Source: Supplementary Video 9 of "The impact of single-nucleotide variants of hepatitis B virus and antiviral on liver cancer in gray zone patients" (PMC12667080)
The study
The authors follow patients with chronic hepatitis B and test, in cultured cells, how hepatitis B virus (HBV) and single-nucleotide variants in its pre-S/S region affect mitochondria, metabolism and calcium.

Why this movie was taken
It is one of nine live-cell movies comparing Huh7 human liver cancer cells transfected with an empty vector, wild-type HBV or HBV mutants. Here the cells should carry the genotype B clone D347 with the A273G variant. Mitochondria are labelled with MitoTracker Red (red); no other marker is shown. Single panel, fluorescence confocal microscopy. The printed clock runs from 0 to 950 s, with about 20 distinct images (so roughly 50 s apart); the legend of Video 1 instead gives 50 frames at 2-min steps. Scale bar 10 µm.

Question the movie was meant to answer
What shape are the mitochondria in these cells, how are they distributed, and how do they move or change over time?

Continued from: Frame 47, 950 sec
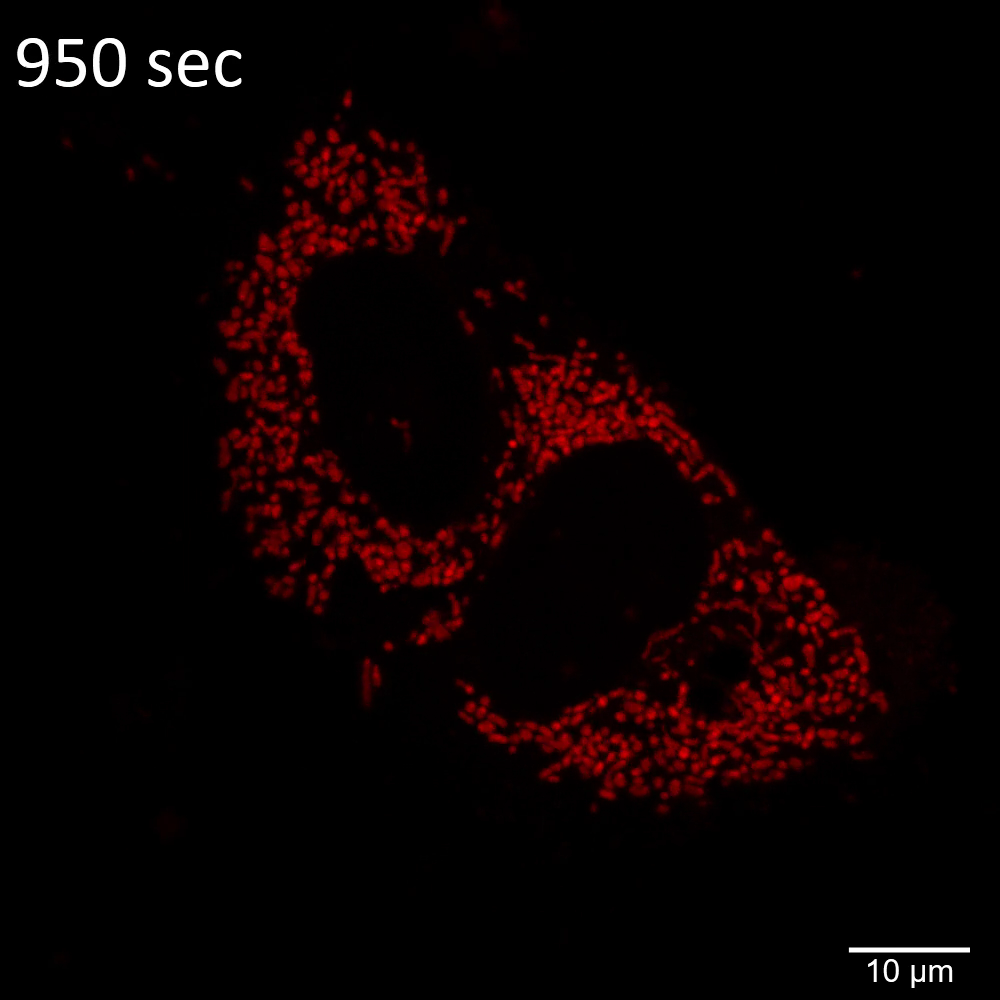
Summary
Mitochondria in these Huh7 cells supply ATP and handle calcium and metabolites. Their shape normally reflects fusion (mitofusins, OPA1) against Drp1-driven fission, and microtubule motors and ER contacts place them. From 0 s the population is already fragmented: some 300 short rods and dots pack the cytoplasm around two nuclei. It remains so at 950 s, without net fusion or widespread swelling; dye signal falls only about a tenth, which bleaching or focus could explain.

Motion is mostly local shuffling. The lone mitochondrion beyond the tapered end moves outward by 150 s, reverses by 300 s, moves out again by 400 s and then comes back, ending about 4 µm to one side of its start, probably by kinesin and dynein or with its cell process. Outer-margin organelles line up at 550 s, clump by 750 s and open again by 950 s. Mitochondria also redistribute: the arm capping the first nucleus draws back about 5–6 µm toward the tapered end, and the strand below that nucleus empties between 800 and 900 s, leaving two rods at its tip. Several apparent divisions or joinings could equally be movement through the focal plane.

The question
The movie answers it partly. Mitochondria are mainly separate rods and ovals about 0.7–1.7 µm long, with a minority of thin tubules. They crowd around both nuclei, especially between them, and become sparse at the margins; the frames at 0, 300, 600 and 950 s show this. They rearrange continually while overall shape holds; the margin group at 600, 750 and 950 s shows this best. Images about 50 s apart in a single plane cannot establish fission or fusion rates; the paper's other movies that were opened also carry clocks of about 50 s per image. In the vector-control movie, long bent tubules mix with rods, and about 35–40% of mitochondrial area lies in large connected or touching objects, against about 1–14% here. The D347 wild-type movie is nearly as fragmented as this one (5–11%). So one field each suggests fragmentation beyond the vector but nothing specific to A273G, and the match of file to construct rests on file order. Other work found all HBV genotypes tested as whole genomes more fragmented than control plasmid in cell culture [PMC11092329].

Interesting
First, thin, dimmer tubules persist from 0 s beside the second nucleus around a round area darker than the nucleus, and a second such area opens by 800–950 s. Vacuoles or lipid droplets would exclude dye this way, and contact with them could favour elongated mitochondria, or these could be a different depth's mitochondria. I am moderately sure the tubules are real; z-stacks with organelle and lipid markers would test this.

Second, specks within the first nucleus's outline flicker in and out until 450 s, brighten from 500 s and link into a thread that lasts to 950 s. It could occupy a nuclear-envelope fold or lie above or below the nucleus. Its presence is fairly certain, its location is not; a lamin label with 3D imaging would decide.

Third, both nuclear outlines shift about 2 µm toward the tapered end by 950 s, while an isolated speck outside the cells moves about 1 µm the other way, arguing against simple stage drift. Behind the second nucleus, a faint dot beyond the cell's far end is drawn in about 9 µm, and the lower strand empties, as if the rear were retracting. Cell crawling could carry mitochondria along and mimic motor transport. I am moderately sure, since focus change also alters outlines; DNA and membrane labels with fixed fiducial beads would separate these.

